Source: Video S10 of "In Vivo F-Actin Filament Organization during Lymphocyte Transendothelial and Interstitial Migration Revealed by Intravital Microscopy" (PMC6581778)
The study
The authors use confocal intravital microscopy of the mouse inguinal lymph node to film lymphocytes leaving high endothelial venules and moving in the surrounding tissue, and follow their F-actin with LifeAct-GFP, a peptide that binds F-actin.

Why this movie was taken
It is part of the description of cell shape in the tissue outside the venules. LifeAct-GFP lymphocytes were transferred into a host mouse; no inhibitor is mentioned for this cell. One cell is shown as a 3D surface (green) computed in Imaris from the LifeAct-GFP signal, so the surface approximates cell outline and its shading is not actin intensity. Single panel, X-Z projection; the same cell is shown in X-Y in Video S9. The thin line is the cell's whole track, coloured by time (violet/blue early, red late), and is drawn ahead of the cell from the start. Images about every 15 s for about 20 min; clock at lower right. Scale bar 3 µm.

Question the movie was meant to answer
How does the cell's shape change over time, and how do any changes relate to its path?

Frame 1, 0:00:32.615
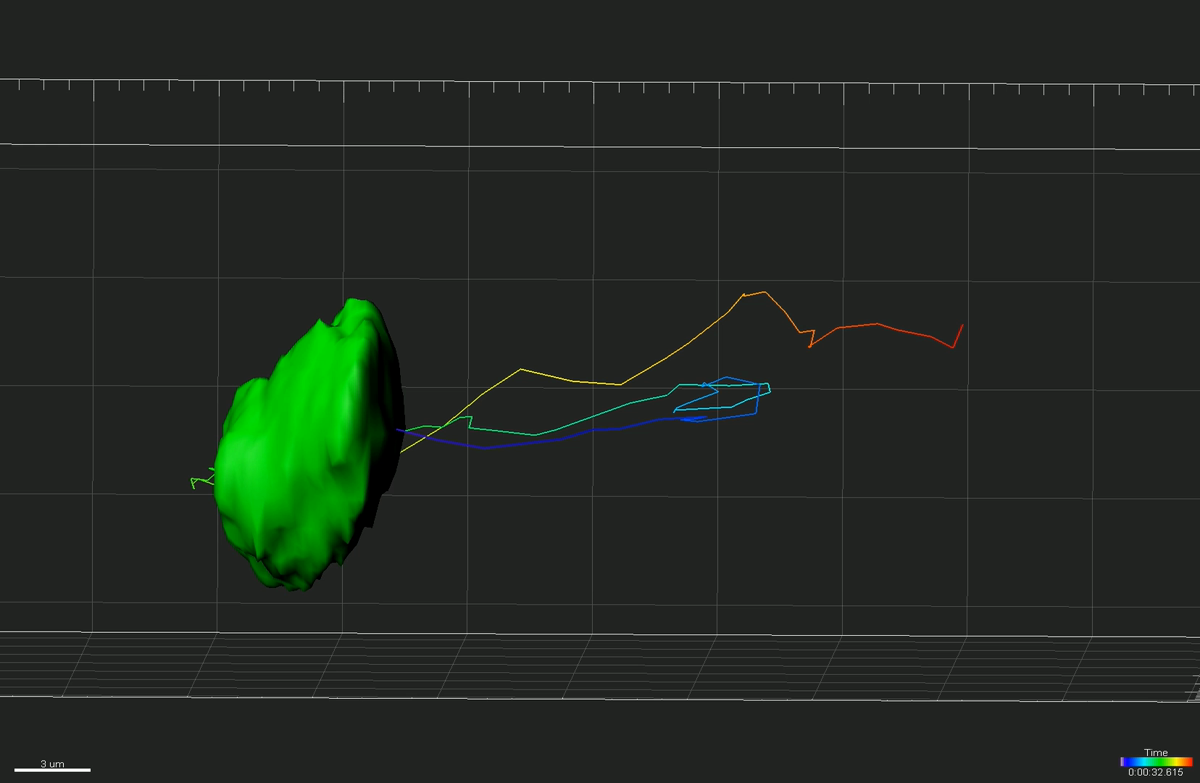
A lymphocyte that has been transferred into the host is crawling through the inguinal lymph node tissue outside the high endothelial venules. In this tissue, known from other work, lymphocytes crawl in an amoeboid way along stromal networks and between crowded neighbours. Arp2/3-driven actin polymerisation pushes the front out, while cortical actomyosin squeezes the cell body and pulls in the rear uropod, with chemokines such as CCR7 ligands promoting motility. Because this cycle remodels the cortex, outline is a readable output of it, and the movie asks whether shape changes accompany advance, pausing and turning. The surface derives from LifeAct-GFP, so it reports roughly where the F-actin-rich cortex lies, not where actin is concentrated.

At half a minute, the cell is compact, about 7.5 µm across and 12 µm deep, with shallow ridges but no distinct leading protrusion or tail. In the X–Y view of the same cell it is only about 7.5 µm each way, so poorer axial resolution probably exaggerates its depth. Polarity cannot be read from shape yet. The track, drawn ahead, shows that the cell will travel roughly 15 µm, loop, return past its start, then set out again and go farther. Seen from X–Y the loop is a wide sideways detour, so a turn along the viewing axis can look like a pause or a reversal here. I call the lower side of this projection deep, although its orientation in the node is not stated. The turns are the test: does the cell round up, or repolarise?

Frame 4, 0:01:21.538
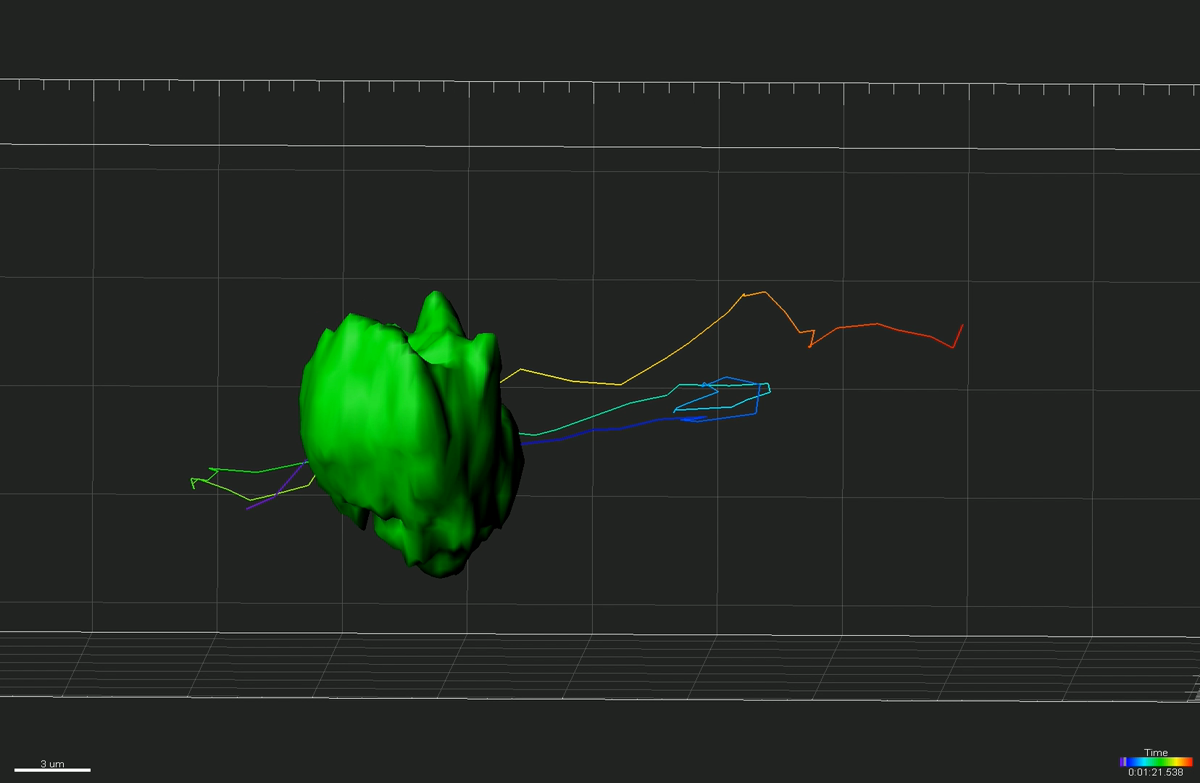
The lymphocyte has begun its first outward run, and its front moves before its rear. In the first 16 s the leading side advances 2 to 2.5 µm while the trailing side moves well under 1 µm, widening the cell along its path from roughly 7.5 to more than 9 µm. The rear then catches up and both sides move on at similar rates, for a net advance of about 4 µm, or 5 µm/min. This fits actin-driven protrusion followed by actomyosin contraction of the rear, although myosin and adhesion are not seen here.

In this projection the cell stays deeper than it is long and shows no narrow uropod. The X–Y view of the same cell, however, shows the rear already tapering by 1:05 while the front broadens, so front-rear polarity is forming and is hidden from this side. The leading half becomes more irregular, with lobes appearing on the deep side and a peak and cleft on the opposite side by the end. These are probably small protrusions or cortex moulded by neighbours, but the fine vertical ridges could come from axial blur and surface thresholding.

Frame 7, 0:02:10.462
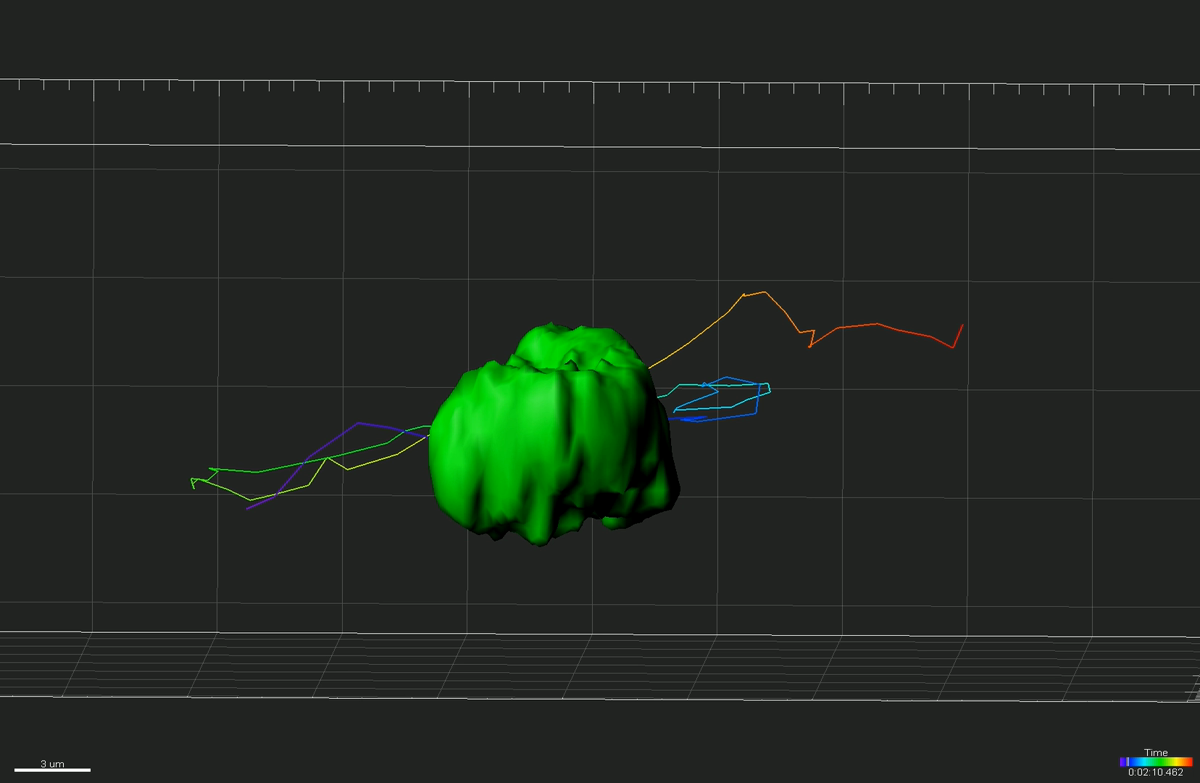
The lymphocyte goes through a clearer extend-then-retract cycle and elongates along its path. Its front advances steadily, about 2 µm per 16 s, while its rear hardly moves for the first 30 s. The cell stretches from about 9 to 12 µm and becomes shallower. In the last 16 s the rear jumps forward by roughly 4 µm, and the cell shortens to about 10 µm.

While extending, the cell is two-lobed. The front lobe starts smaller and grows as the rear lobe shrinks, so cell contents probably flow forward. The X–Y view of the same cell shows a waist at 1:38 as well, then a broad front with a narrow, uropod-like tail, so the narrowing is not just axial blur. The cleft stays nearly fixed in the tissue while the front moves past it. That favours a narrow gap between unlabelled neighbours or stromal fibres, although a cortical actomyosin ring held in place by adhesion could look similar. Actomyosin contraction, or release of a rear attachment, probably drives the late retraction. The cell also bends about 3 µm to one side along the viewing axis, a gentle curve, so this shape change mainly accompanies advance.

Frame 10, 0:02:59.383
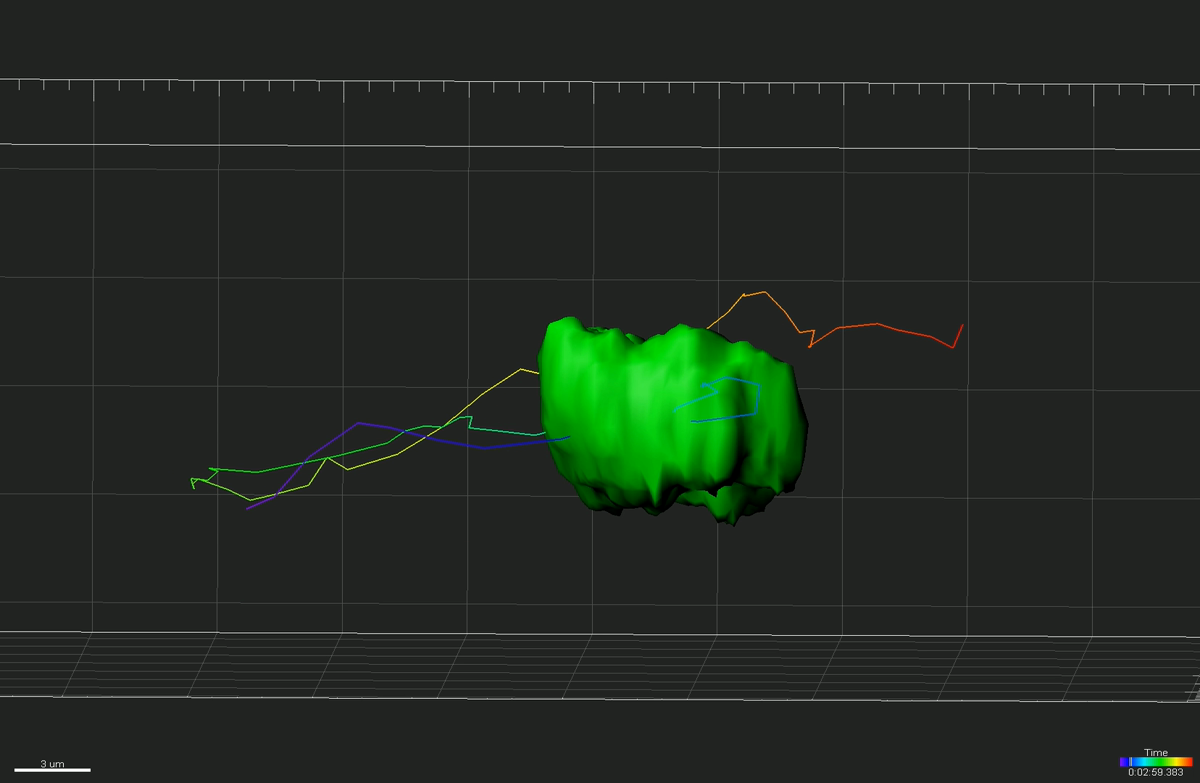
The lymphocyte completes its outward run at roughly 6 µm/min in this projection, nearer 7 with its sideways drift, with its front and rear out of step again. The rear finishes its retraction first: it moves about 2.3 µm in 16 s, and the two-lobed top merges into a compact dome. The rear then nearly stalls while the front gains another 2 µm, before both ends advance together by about 1.5 µm. Front advance stays fairly even while the rear moves in bursts, consistent with sustained actin-driven protrusion and intermittent actomyosin contraction or adhesion release.

The cell is now about 10.5 µm long and 8 µm deep, so its long axis lies along its path. A new groove appears well beyond the earlier cleft and then fades. That could be another tight spot or a transient cortical constriction, so tissue confinement remains a guess. The narrow tail seen in X–Y at 2:10 has been drawn in, and by 2:59 the rear is broad in both views, with a raised knob. In X–Y a blunt point now leads. The cell's centre has reached the start of the loop, but no rounding or reversal is visible yet.

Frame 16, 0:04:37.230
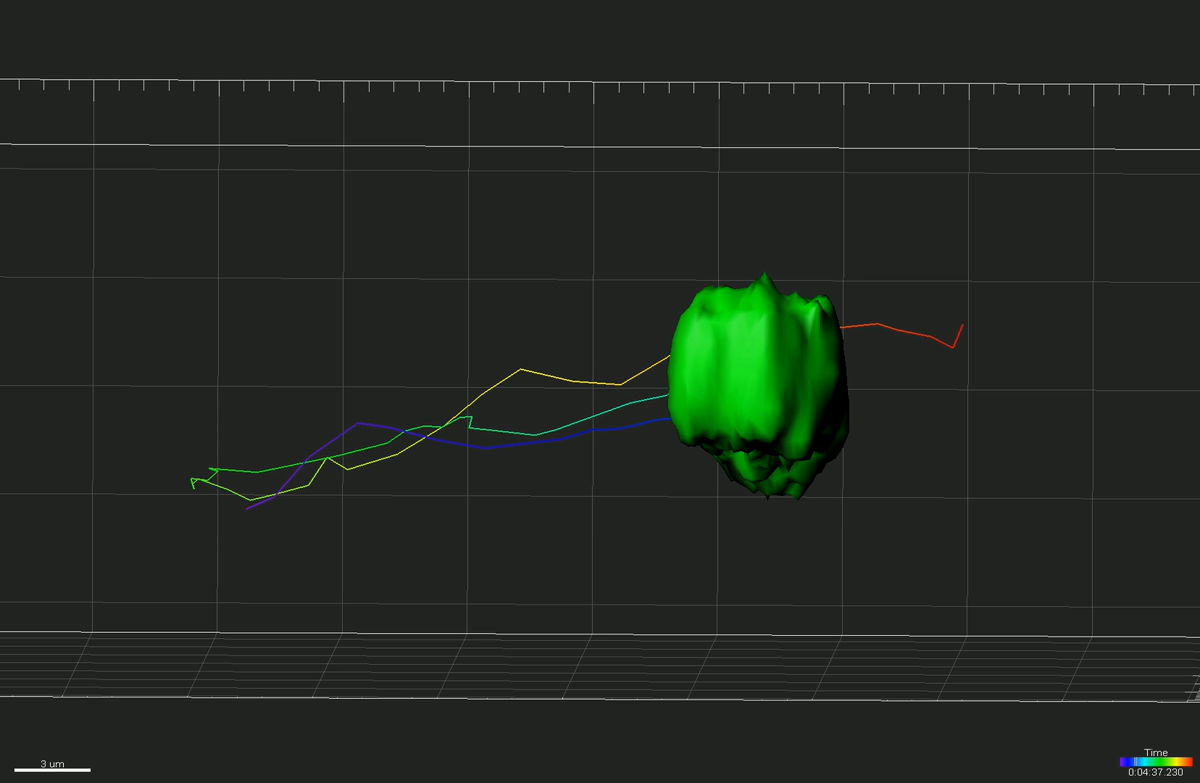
The lymphocyte turns sideways, stretching at both ends before swinging its long axis into the new heading. It looks stalled here, but in the X–Y view of the same cell its centre moves almost 6 µm along the viewing axis while gaining only about 3.5 µm outward. Its rear first moves forward about 2.5 µm, but over the next 32 s extends backward by about 3 µm while the front creeps on. By about 65 s into the interval the cell is two-lobed and about 13 µm long. This is no longer simple front-led extension: the former rear may briefly be protruding as a competing front, or springing back.

The rear then jumps forward about 4 µm in 16 s, carrying the cell onward. Finally the rear advances again as the front withdraws over 1 µm, leaving the cell about 7 µm long and 9 µm deep. In X–Y it now measures about 9 µm along the viewing axis, broad ahead and tapering behind. The apparent compaction is therefore largely a cell that has swung toward the line of sight, not one that has rounded up. Protrusion has probably shifted to one flank of the front while contractility drew in the losing end, though an obstacle could deflect the cell in the same way.

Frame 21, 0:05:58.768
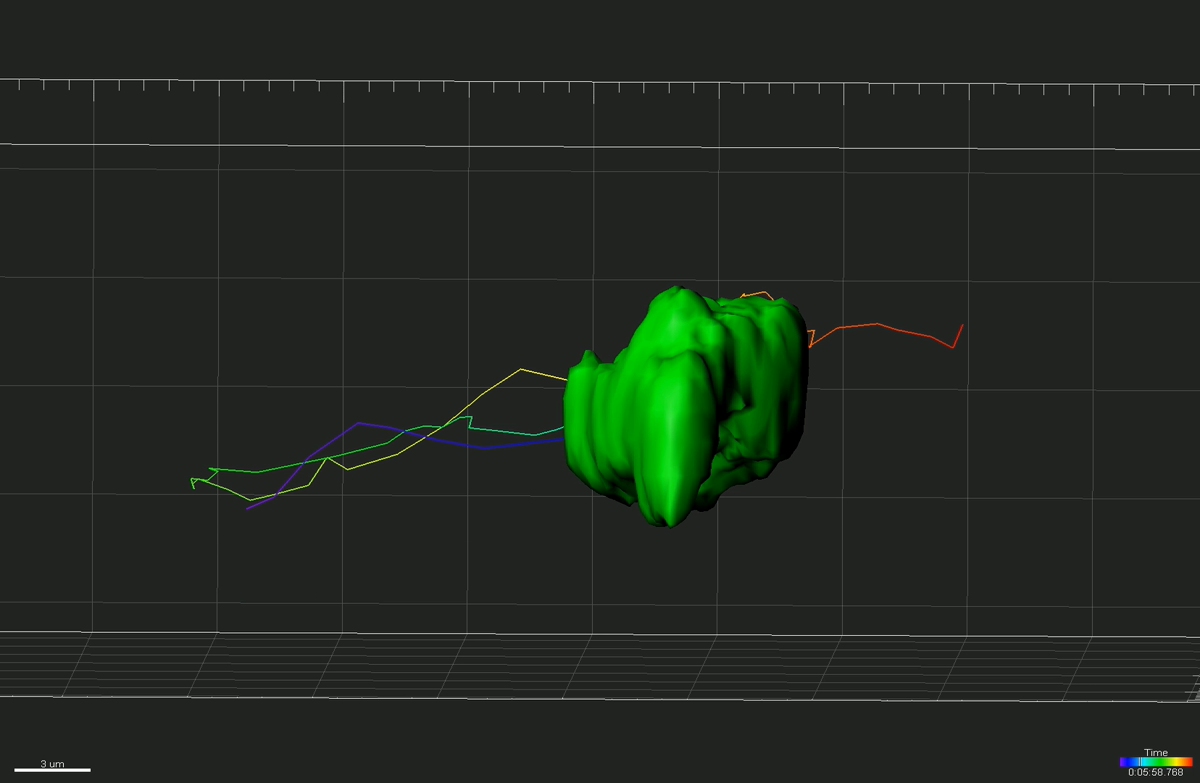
The lymphocyte halts its sideways run and changes polarity through competing lobes rather than by rounding up. Within 16 s a lobe pushes inward almost 3 µm while the outward side stays put, lengthening the cell from 7 to 10 µm and opening a deep arch between two lobes. In the X–Y view of the same cell this lobe comes from the flank of the advancing end, while the former rear persists as a separate taper. It is therefore a side protrusion, not the old rear turned front.

The two sides then contend. The inward lobe gains another 1.5 µm, then slips back slightly, and the outward side re-extends by over 1 µm before retracting nearly 2 µm as the inward one advances again. The cell's centre moves inward only about 3 µm, at roughly 2 µm/min, and its sideways advance fades to almost nothing. By the end X–Y shows two lobes facing back the way the cell came and a narrow tail where it had been heading, so front and rear have exchanged along the viewing axis. Rival actin-driven fronts probably competed until contractility gathered in that tail, though an obstacle could have stopped the cell first. In neutrophil-like cells, weakly polarised cells reverse more readily because their rear is less suppressed by RhoA and myosin II (PMC8595366).

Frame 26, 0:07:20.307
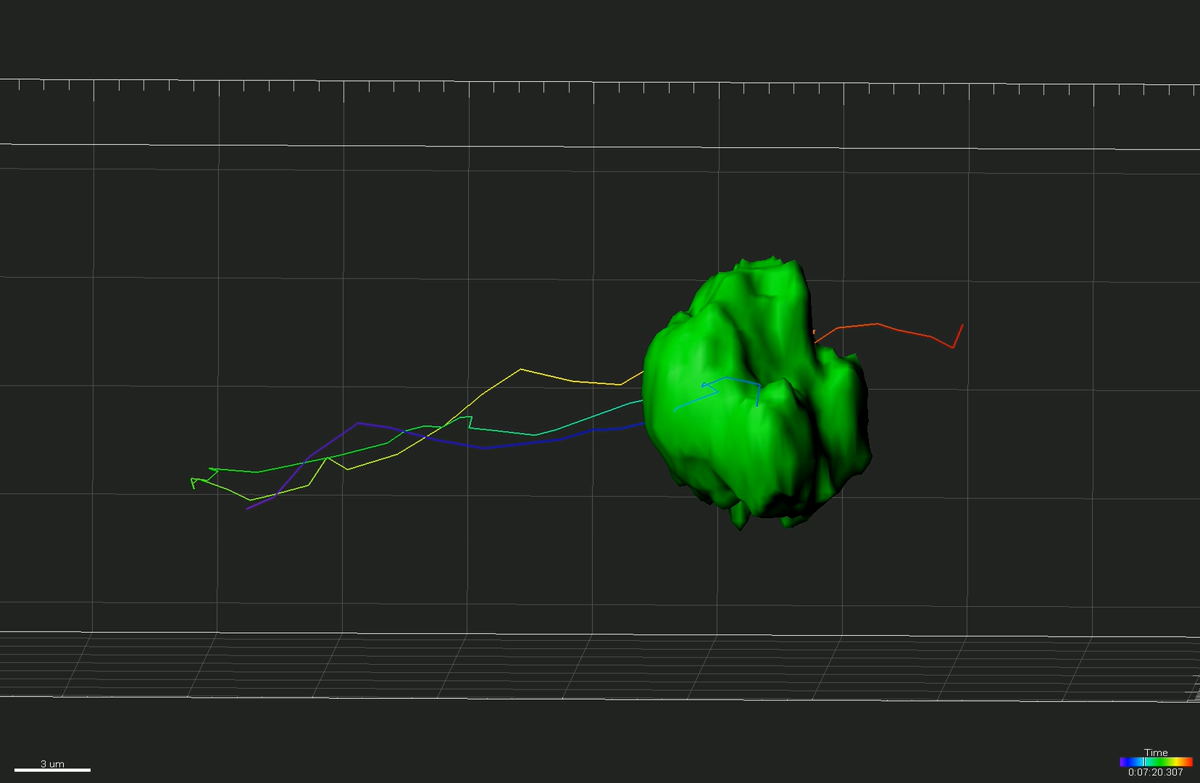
The lymphocyte runs back along the viewing axis with its polarity reversed, then steers outward. Its centre seems to stay put for the first 49 s, but in the X–Y view of the same cell it retraces about 5 µm of its sideways path, at roughly 6 µm/min. Over the first 16 s the outward side withdraws about 2 µm and the inward side slightly, so the cell looks compact at about 7 µm. Along the viewing axis it is then about 11 µm long: it is stretched along its heading and seen end-on. Over the next 32 s it shortens along that axis to about 8.5 µm and widens here by roughly 1 µm on each side. That fits an extend-then-retract cycle running toward or away from the viewer, not two fronts in deadlock.

The cell then steers outward: both ends shift about 2.5 µm in 16 s and 1 µm more in the next. Length stays near 9.5 µm, so the step lacks an obvious stretch, although one shorter than the frame interval could be missed. The cell deepens to nearly 11 µm, with a cleft separating a tall lobe from the leading one, and X–Y shows a knob out on the leading side. The centre is about 5 µm to one side of its first outermost point, so the apparent return to the same place is an effect of projection. Protrusion has probably moved to one flank of the front again.

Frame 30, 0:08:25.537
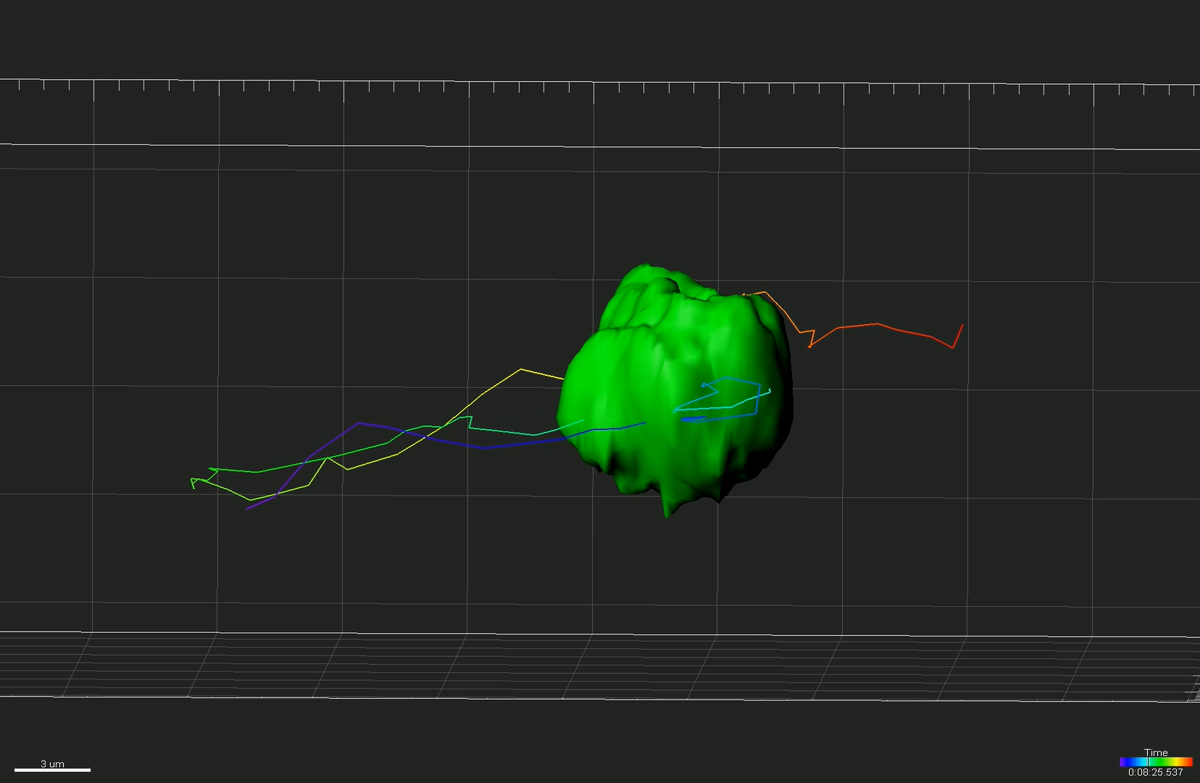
The lymphocyte makes a tight U-turn, led by a protrusion on its flank, and this time it heads back inward. It gains under 1 µm outward in the first 16 s, then its inward side pushes out by about 0.6 µm and then 2 µm. The outward side begins to retract only after this new protrusion appears, so the cell stretches from about 9 to 11 µm. In the last 16 s the old front withdraws about 3 µm while the new one adds 1.5 µm. Over the last 33 s the centre moves inward at roughly 7 µm/min.

In the X–Y view of the same cell the new lobe appears at one corner by 7:53 as the outward end thins to a tail-like process, and the centre shifts about 3 µm along the viewing axis. The lymphocyte therefore turns through the side rather than simply swapping ends. The old front does not re-extend, probably because contractility has settled there. The deep outer cleft closes, a lobe appears at the new front, and the cell then looks broad and rounded here, although X–Y shows its front forked. No compaction along the path preceded this turn, so it is not a required step. The outermost point lies about 5 µm from the earlier one along the viewing axis, so the two turns do not point to one local obstacle.

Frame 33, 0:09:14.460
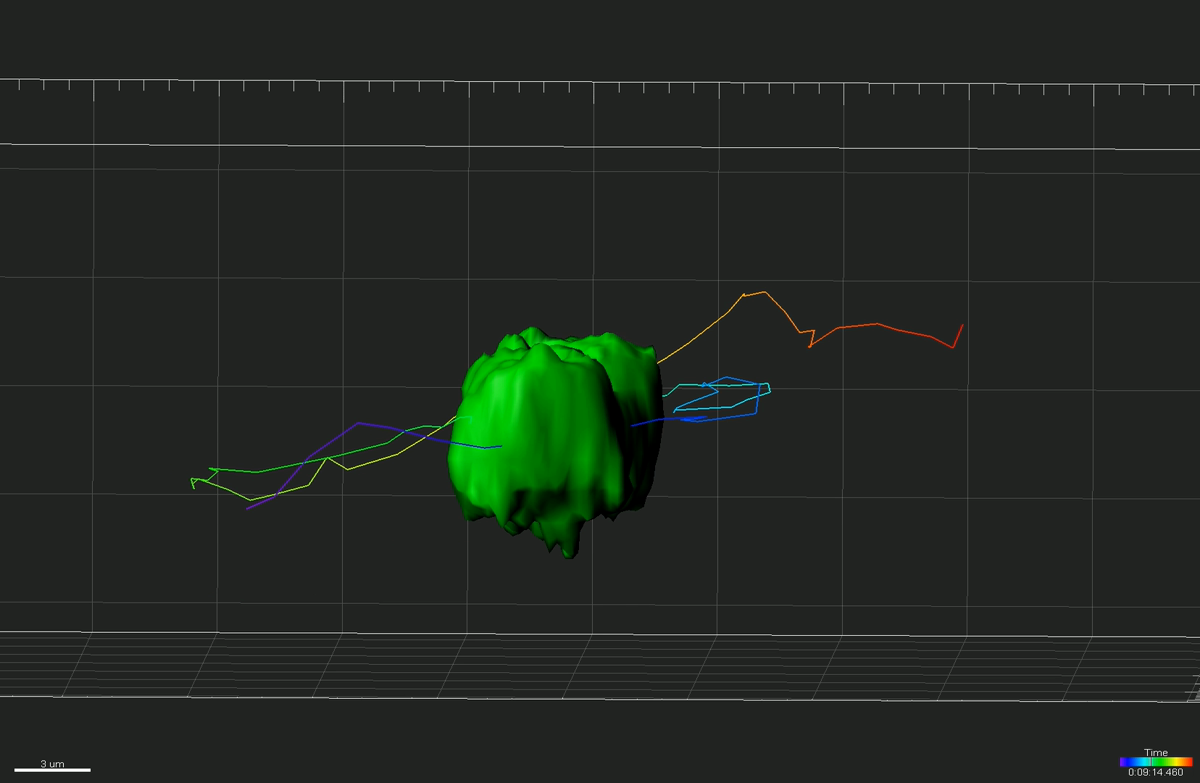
The lymphocyte holds its new polarity and keeps heading back after a brief pause, so the U-turn has become a sustained run. For the first 16 s both ends move only about 0.5 µm, while a blunt lobe and a thin finger appear on the deep side. In the X–Y view of the same cell the front is forked into two lobes during this pause. One of them shrinks as the other advances and is gone by 9:14, so rival protrusions probably compete before one wins; the thin finger could be a surface-threshold artefact. The front then advances about 2 µm and the rear only 1 µm, stretching the cell to just over 10 µm with a leading and a trailing lobe. In the last 16 s the front gains another 2 µm, but the rear jumps almost 4 µm and the cell shortens to about 8.5 µm.

The extend-then-retract cycle of the outward run is therefore restored in the opposite direction, with a net advance of roughly 6 µm/min here and 7 µm/min with its sideways movement. The old front never re-extends, which strengthens the view that contractility has settled there. The track runs 2 to 3 µm to one side of the outward one, less than half a cell width, so the lymphocyte may be using nearly the same passage, but the neighbouring tissue is unlabelled.

